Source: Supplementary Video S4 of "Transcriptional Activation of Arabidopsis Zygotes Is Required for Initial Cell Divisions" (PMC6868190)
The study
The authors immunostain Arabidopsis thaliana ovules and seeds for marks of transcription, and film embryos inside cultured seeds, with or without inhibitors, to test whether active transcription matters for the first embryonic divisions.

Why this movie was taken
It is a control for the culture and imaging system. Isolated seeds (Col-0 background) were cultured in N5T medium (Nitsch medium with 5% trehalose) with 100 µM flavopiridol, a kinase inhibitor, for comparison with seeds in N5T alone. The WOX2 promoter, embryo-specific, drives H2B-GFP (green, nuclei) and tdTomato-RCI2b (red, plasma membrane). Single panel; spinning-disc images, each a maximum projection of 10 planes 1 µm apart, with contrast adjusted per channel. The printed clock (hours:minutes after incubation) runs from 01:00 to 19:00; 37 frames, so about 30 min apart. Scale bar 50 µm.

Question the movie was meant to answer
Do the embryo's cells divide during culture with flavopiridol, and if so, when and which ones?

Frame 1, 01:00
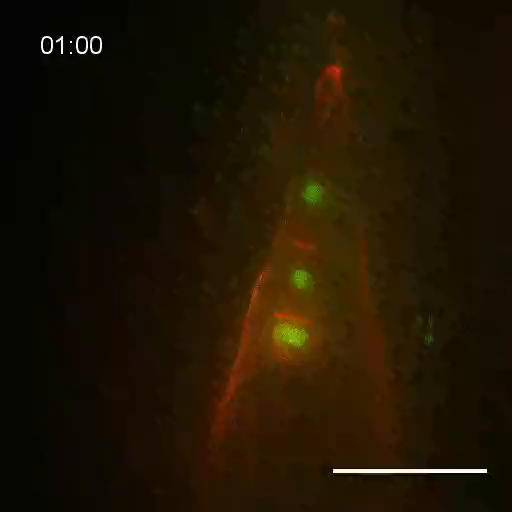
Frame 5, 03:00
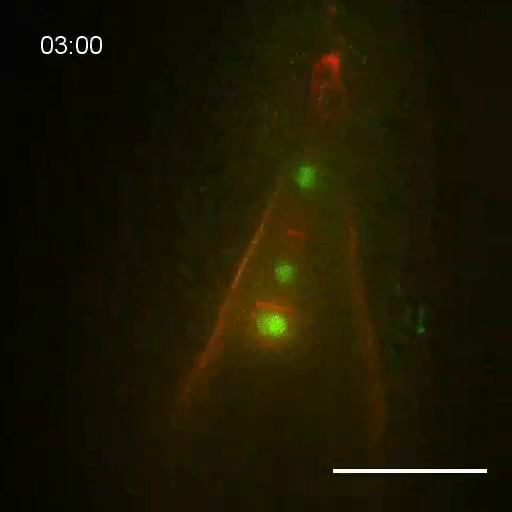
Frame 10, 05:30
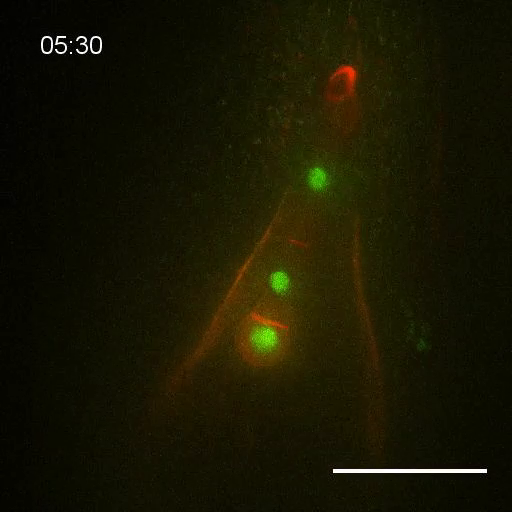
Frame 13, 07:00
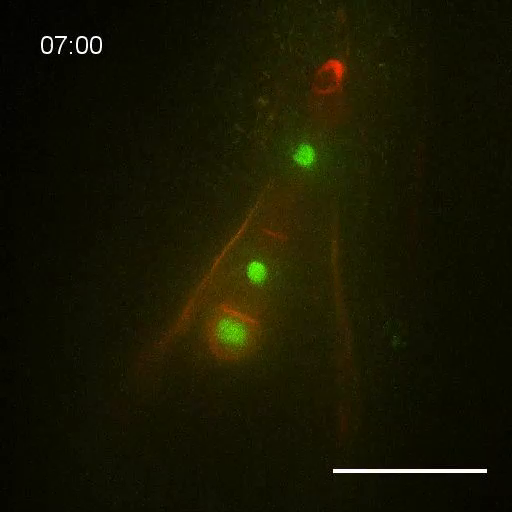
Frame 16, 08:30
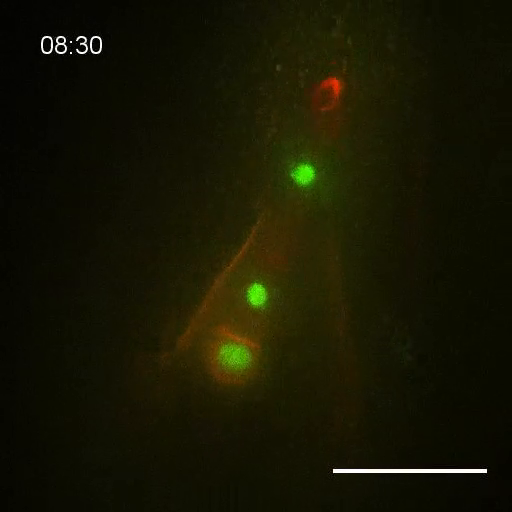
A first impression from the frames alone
Suspensor H2B-GFP overtakes apical H2B-GFP although the WOX2 reporter should favour the apical lineage. Frames: through about 05:30 the apical chromatin is the brightest in the embryo. From 06:00 the suspensor nuclei are generally brighter, and they also enlarge, the upper one from about 5.5 to 8 µm. The comparison is within one frame and channel, so whole-channel contrast scaling alone should not reverse the order. Established: native WOX2 expression is associated with the apical lineage after the zygote divides, and flavopiridol can block transcription elongation. Inference: suspensor cells may keep making H2B-GFP from stored mRNA, escape the block, load histone during S phase or endoreplication, or fail to silence the promoter. The notes say the N5T-only upper nucleus also grew and brightened, so the rise may be normal; the reversal needs testing.

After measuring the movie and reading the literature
Stalk nuclei outshine embryo nuclei, drug or not
In one drug-arrested plant embryo the two stalk nuclei become brighter on the display than the embryo-proper nuclei, but a drug-free embryo shows the same switch, and focus, overlapping nuclei and clipped brightness can explain much of it.

In this single flavopiridol-treated embryo the two suspensor (stalk) nuclei do become brighter on the display than the embryo-proper nuclei. The switch falls between 05:30 and 06:00 (peak ratios 0.73/0.83 to 1.15/1.25) and holds in frames 11-36, 26 of 37. Both suspensor nuclei widen, from about 6 to about 7.5-8 µm, partly through clipping.

The cause is untested. Raw stacks, bleaching, nascent RNA, DNA content or further treated embryos would be needed, and none can be had from these movies.

Three things weaken the comparison. The apical signal comes from two nuclei that overlap early; their sum exceeds either suspensor nucleus in all 37 frames. Late suspensor nuclei are clipped, apical ones are not. Focus and tilt change: projected length grows from 46 to about 77 µm and suspensor edges sharpen, tracking brightness (rho -0.77, -0.89). In the one step to 06:00 both suspensor nuclei gain about 30% while the apical pair drops, which suggests refocusing rather than synthesis. Against a purely optical account, the apical nuclei show texture at frames 32-36 and are still 1.5-2 times dimmer per nucleus.

The drug-free movies matter most. In DMSO (S5) the order reverses at frame 12→13 without flavopiridol; suspensor nuclei are brighter in 8 of 14 measured frames, as the apical nuclei divide and blur. In N5T alone (S3) suspensor signal rises 2.7-3.0-fold by 08:30, against 2.3-2.5-fold here. So the rise is not special to the drug.

Some results go the other way. S3 does not reverse. In S5 and S10 the apical nucleus is brighter early, so the reader's premise is not simply wrong; only S3's lower suspensor nucleus contradicts it. The apical rise by 08:30 is smaller under drug, 1.26-fold against at least 2.1-fold. S5's switch coincides with division and this one does not, so they may differ in cause. Each condition is one embryo.

The paper prints this embryo in Fig. 3b but scores only arrest, 30 of 32. Its Methods report maximum projection and per-channel contrast adjustment. The review PMC13062709 states that WOX2 is apical after division; that a stable histone fusion could outlast or be inherited from zygotic expression is inference. I found no published lineage comparison of this reporter under inhibitors; Gooh et al. 2015 could not be opened.

Verdict: real on screen, probably ordinary, no evidence for suspensor escape from a transcription block.

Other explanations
Causes can act together, so percentages overlap.
1. Suspensor cells specifically escape a transcription block (3%). For: suspensor rises 2.3-2.5x by 08:30 while apical rises 1.26x. Against: untreated rise is at least as large; the apical sum also rises; stored mRNA or GFP maturation needs no new transcription. Needs nascent RNA: not run.
2. Flavopiridol limits the apical rise (8%). For: 1.26x v 2.1x in S3, and the S3 value is clipped, so its true rise is larger. Against: one embryo each, apical focus and orientation differ, and starting stages are not matched. Needs raw stacks: not run.
3. Focus, overlap and display alone (25% as sole cause, about 90% as contributor). For: in the single step 10→11 both suspensor nuclei gain 30-34% while the apical pair loses 6% integrated and 15% peak. Against: the per-nucleus gap in textured late frames.
4. Endoreplication or S-phase loading (7%). For: wider nuclei. Against: untreated suspensor nuclei brighten similarly and then divide. DNA content not measured.
5. Arrest prevents dilution by division, so basal nuclei stay bright (30% as contributor). For: S3 basal nuclei divide and the most basal fades, core 247→94 from frame 24 region to frame 36. Against: these nuclei also leave focus; it does not explain the switch at 06:00.

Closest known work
Nearest opened: PMC6868190 (source). Same embryo, reporter and drug; scores division only. New here: only the measured brightness order and its comparison with the drug-free movies.
PMC13062709 (opened): review stating WOX2 stays apical after zygote division and WOX8 basal. Supports the premise for the gene; does not treat an inherited, stable H2B fusion. It cites Gooh et al. 2015, source of the culture, which I could not open.
PMC12138180 (opened): WOX2 and WOX8 as apical and basal markers, pWOX2:NLS-DsRed at globular stage; other protein, no inhibitor or time course.
PMC11180018 (opened): WOX2 function, no suspensor reporter data in the passages. PMC7070050 (opened): search words WOX2 and H2B gave no match. PMC10095797 (opened) and PMC11218825 (opened): nothing relevant found.
PMC6244982 (not opened): pea suspensor endoreplication; other species. PMC3404087 (not opened): mouse H2B-GFP is lost by dividing cells and retained by rarely dividing ones; same principle, other organism.

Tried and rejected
My first draft said 3 of 3 movies had suspensor at least as bright as apical and that the reporter does not favour the apical lineage early; S5 and S10 early frames contradict this, so both claims are withdrawn. Fixed-threshold area as size: depends on brightness, replaced by half-maximum width. Fixed-threshold segmentation merged S3 nuclei after frame 10; replaced by discs. S3 after about frame 20: nearly all cores 241-250, clipped, so no ranking is possible beyond the fading basal nuclei. S8 automatic detection picked up background and a neighbouring seed. Uniform contrast rescaling cannot reverse order within a frame. Edge width of the S4 apical pair not used as a focus measure, as overlap dominates it.

